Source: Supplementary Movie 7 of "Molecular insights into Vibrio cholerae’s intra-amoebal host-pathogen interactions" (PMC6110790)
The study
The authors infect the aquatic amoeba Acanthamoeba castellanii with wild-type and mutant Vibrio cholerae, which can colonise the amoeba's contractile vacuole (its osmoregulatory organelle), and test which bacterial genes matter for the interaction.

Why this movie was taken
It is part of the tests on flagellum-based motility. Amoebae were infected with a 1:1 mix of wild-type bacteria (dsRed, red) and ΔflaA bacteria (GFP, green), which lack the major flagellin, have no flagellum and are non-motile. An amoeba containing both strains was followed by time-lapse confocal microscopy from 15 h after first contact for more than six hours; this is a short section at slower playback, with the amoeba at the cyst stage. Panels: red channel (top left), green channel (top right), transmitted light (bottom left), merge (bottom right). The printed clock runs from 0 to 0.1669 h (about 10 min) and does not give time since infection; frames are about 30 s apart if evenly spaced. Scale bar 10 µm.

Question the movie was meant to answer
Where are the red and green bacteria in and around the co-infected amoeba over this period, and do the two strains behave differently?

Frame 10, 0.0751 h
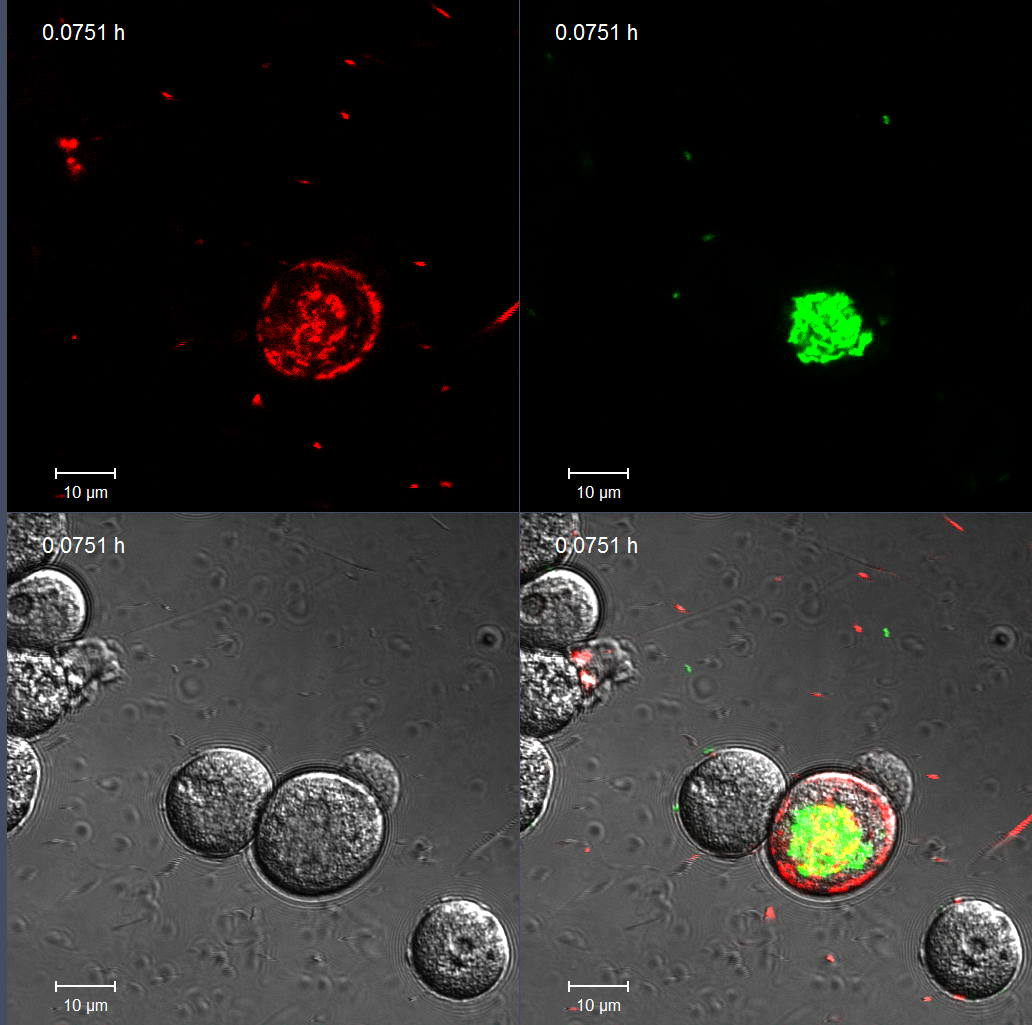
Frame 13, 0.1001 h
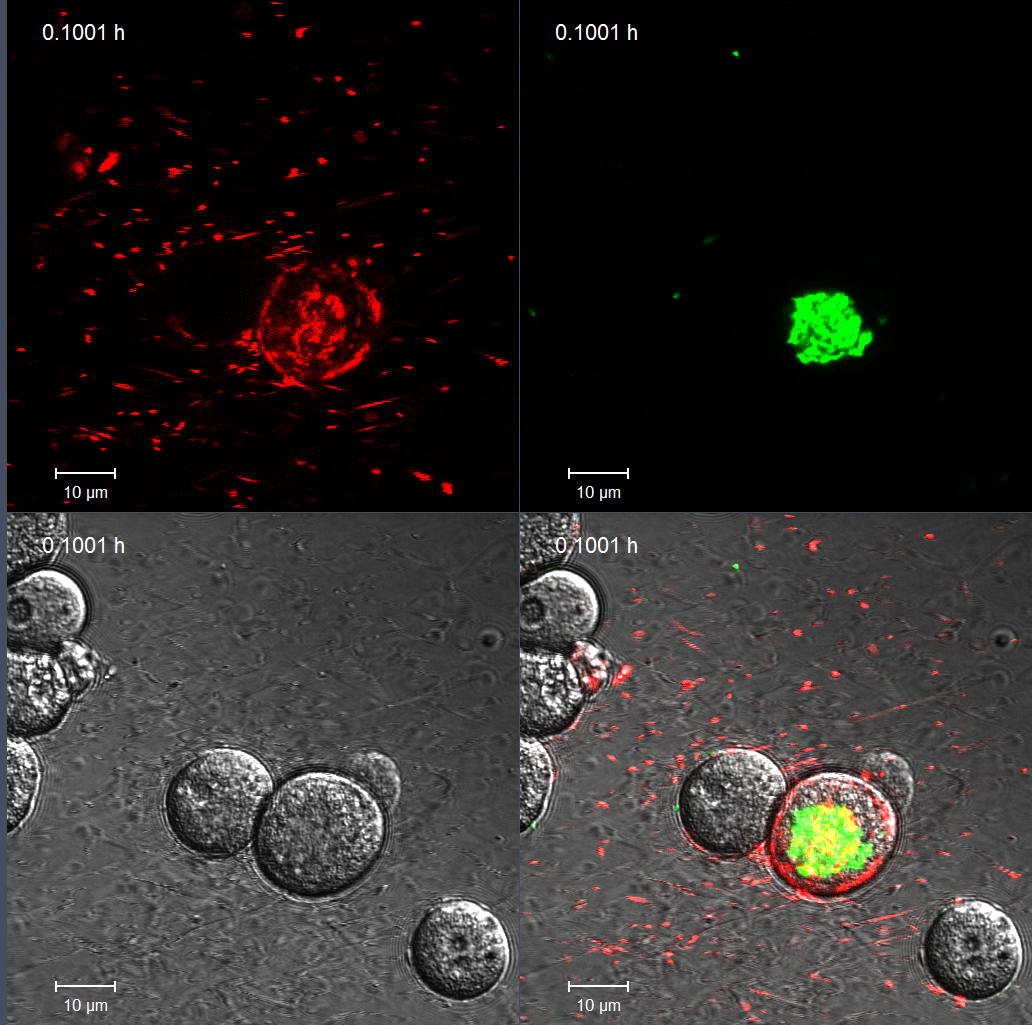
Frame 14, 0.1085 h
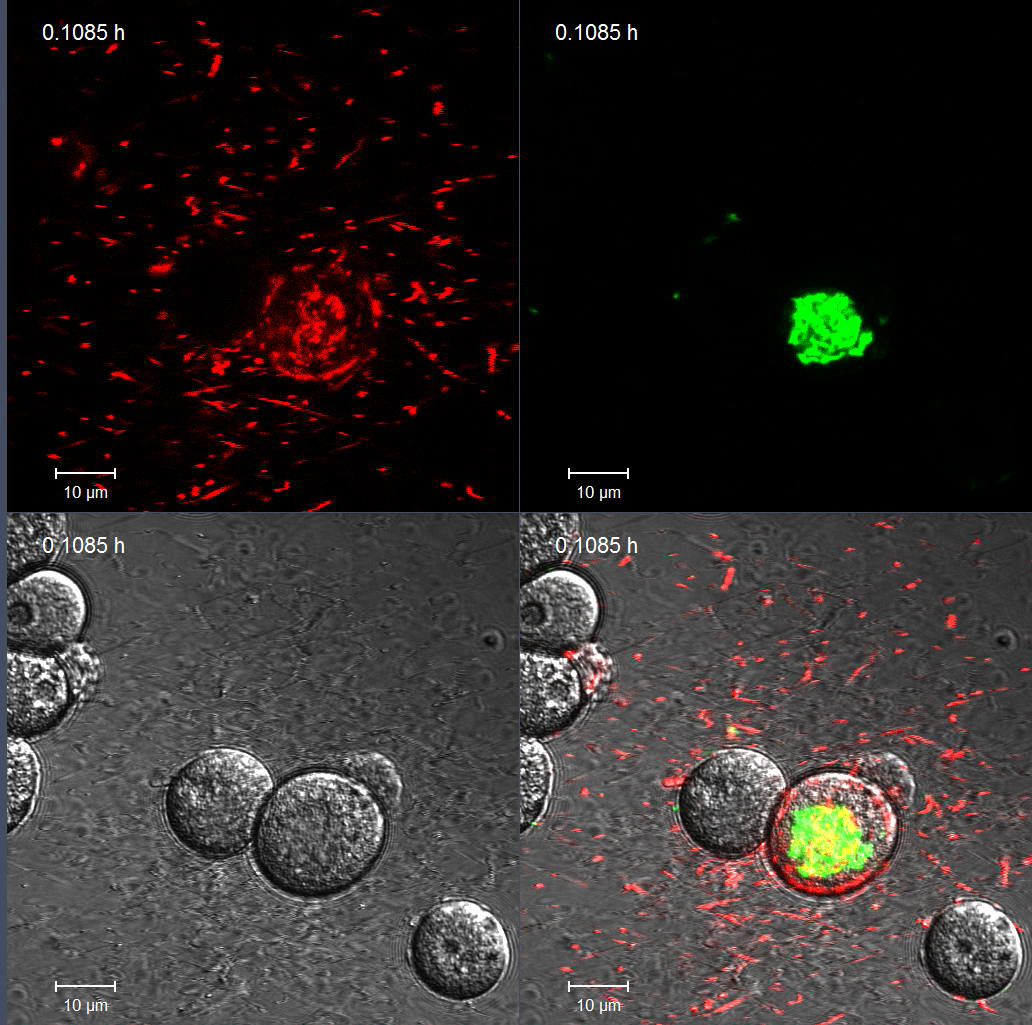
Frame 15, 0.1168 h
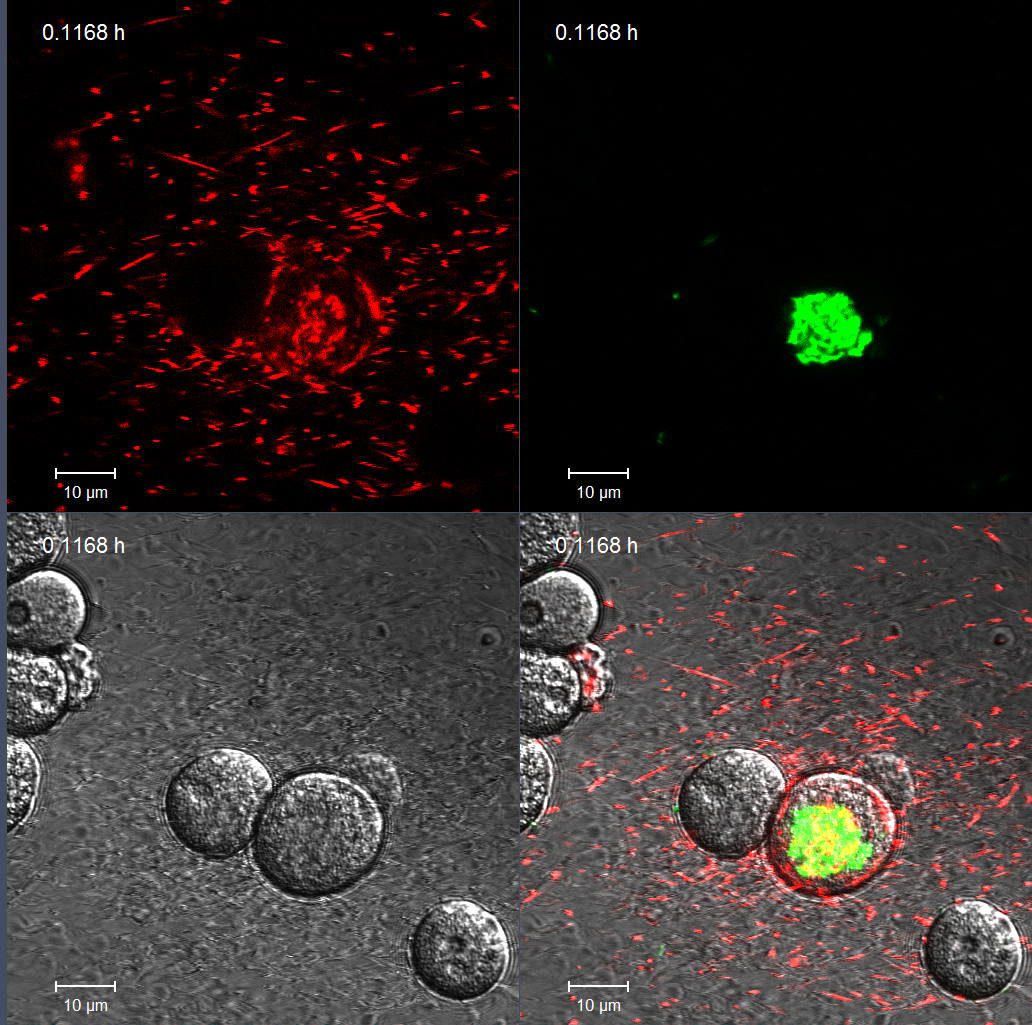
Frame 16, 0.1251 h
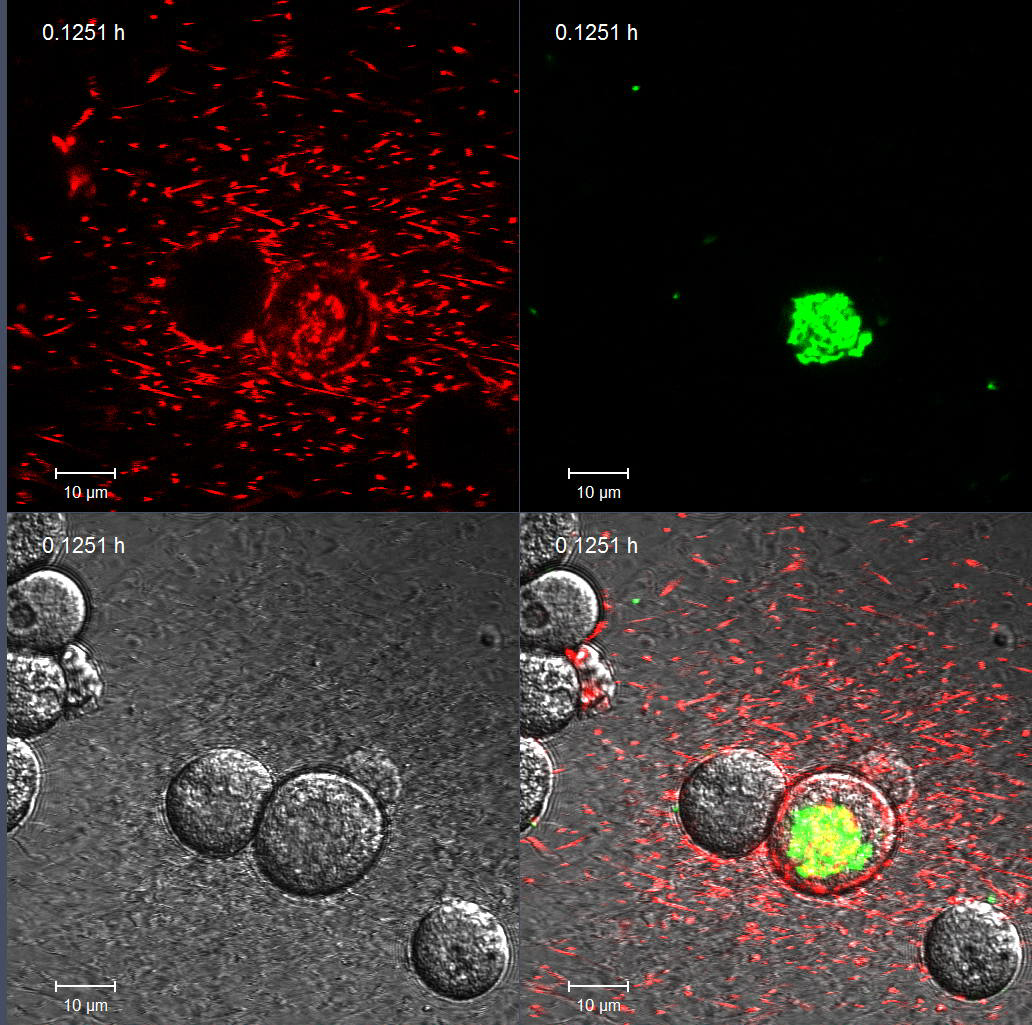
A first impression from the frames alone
A wild-type surge lasts minutes, far longer than one swimmer should stay in the field. Seen: free wild-type cells rise from a sparse background after frame 10, peak near frame 17 and fall about as fast by frame 21. Transmitted light shows the same rise and fall in rods, so dsRed brightness is not the cause, and growth is far too slow. Known: Vibrio with a polar flagellum swims tens of micrometres per second or more, so one cell should cross this field in seconds. Inference: the swimmers turn over many times during the surge, which needs a sustained supply or a large moving accumulation. A single nearby burst should spread out faster than a rise lasting about three minutes. Candidates are a travelling chemotactic or oxygen-seeking band, a bioconvection plume passing through the section, or prolonged release from an unseen lysing cyst.

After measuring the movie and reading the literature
Swimming cholera bacteria briefly crowd a dying cyst
In one filmed event, a cloud of swimming cholera bacteria built up around an infected amoeba cyst and was mostly gone within about five minutes, and it seems too large to be only bacteria leaking out and swimming away, so many may have been attracted to or held near the dying cyst, which remains untested.

One cyst lysis was filmed (1 of 1), with no chemotaxis mutant and no measured swimming speed, so the cause of what follows is untested.

The surge the first reader saw is real. Free wild-type cells rise from about 20 to 514 per section at frame 17 and fall to 79 by frame 21, while free non-motile green cells stay at 10-16. Four thresholds give the same curve, and transmitted light agrees.

It is a local event, not a whole-field one. The cloud is a hill with sigma about 26 um, centred 1.3 um from the middle of the infected cyst at the peak. The cyst is the best of five visible candidate centres in 8 of 11 surge frames, clearly in 6; frame 13 goes clearly against it, favouring the left neighbour. All quadrants peak together, which speaks against a travelling band at 30 s sampling; a single diffusing burst leaves a long tail that is not seen. The parent movie shows only this surge, and vacuole rupture in Movie 6 brings none in 31 of 31 frames. From about 10 to 1 min before the surge, a round body in the cyst fades while nearby texture does not; I infer that the cyst is dying.

Are the swimmers escapees? Two results argue that this is not the whole story. Red in the cyst's plane is the same at the end as before, with at most about 7% lost, while hundreds of extra cells fill the plane outside; a loss of red is detectable, as vacuole rupture shows. And a simple leak-and-swim model needs at least 68,000 cells, whereas the cyst has room for about 9,200 (speed). Three results go the other way or are neutral: the radial profile is close to the 1/r of a leak except at frames 15-17, a temporary loss could be hidden at the peak, and the standing stock at any moment could just fit in the cyst. I therefore put attraction or retention near 62%, and recruitment mainly from the medium at 50%.

The paper shows the peak in Fig. 6c as spread after lysis and infers escape by motility. Neither the passages read nor the Supplementary Information passages report the fall or consider recruitment. Gathering at short nutrient pulses is known in theory, so this is a possible new case of a known kind. Two tests would decide: a motile, non-chemotactic strain, and a third-colour wild type present only outside the cyst.

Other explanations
1) Simple escape of WT and dispersal (paper's reading), about 28%. For: centred on the cyst; near-1/r profile; early cells (frames 11, 13) centred toward the left neighbour and bright cells at the cyst/neighbour junction, as from a local leak; pattern of the inner ring changes (correlation about 0.8 to 0.44). Against: plane not depleted in the end; the model needs about 7 to 600 times the cyst's maximum content. Slow, circling or surface-trapped cells would weaken that budget. 2) Escapees held near the leak by chemotaxis, about 12% (part of attraction or retention). 3) Release from an unseen cyst above or out of frame, about 4%: cannot be excluded directly above. 4) Travelling chemotactic or oxygen band, about 3%: no moving front, though 30 s sampling could miss a fast one. 5) Bioconvection plume or bulk flow, about 3%: green unchanged and hill stays near the cyst; flow itself could not be tracked and there were no beads. 6) One distant brief burst: best pulse model leaves 11-13% of variance and predicts 209-233 cells at frame 21 against 56 excess seen; a symmetric hump leaves 0.9%; rejected. 7) Focus, gain or growth: rejected.

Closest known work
Nearest opened on the event: PMC6110790 (source): same cloud, read as escape. Nearest opened on mechanism: PMC7960630 (passages): models bacteria gathering at a transient pulse of attractant, and cites lysing phytoplankton work (Smriga 2016); same kind of response, but theory, no Vibrio, no amoeba. PMC8478464 (opened passages): V. cholerae swimming, 94 um/s; no host. PMC11559031 (opened passages): lysis as a point nutrient patch; cites Blackburn 1998. PMC7550010 (abstract only): V. vulnificus chemotaxis in tissue. Blackburn 1998 and Smriga 2016 could not be opened, so their resemblance is a lead only. Left as new: the measured rise and fall of a V. cholerae cloud on one lysing Acanthamoeba cyst, with the cyst not depleted; the attraction reading is not proven.

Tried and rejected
First cyst mask misplaced, redone. Zone profile beyond 53 um contaminated by left-hand amoebae; replaced by masked fits. First positive control for red loss in Movie 6 was mis-centred; redone with a fitted vacuole and worked. Upper-left cell's round body failed as a stability control because its match was already falling (0.80 to 0.70, then 0.2), so the same cyst's texture and a debris spot were used. Two guessed paper ids failed. Not possible here: chemotaxis mutant, tracer beads, swimming speed, depth series. Corrected from the first version: an unsupported Movie 5 sentence, the timing of the fading body, the budget factor (now 7 to 600), and 'every other cell is a worse centre'.

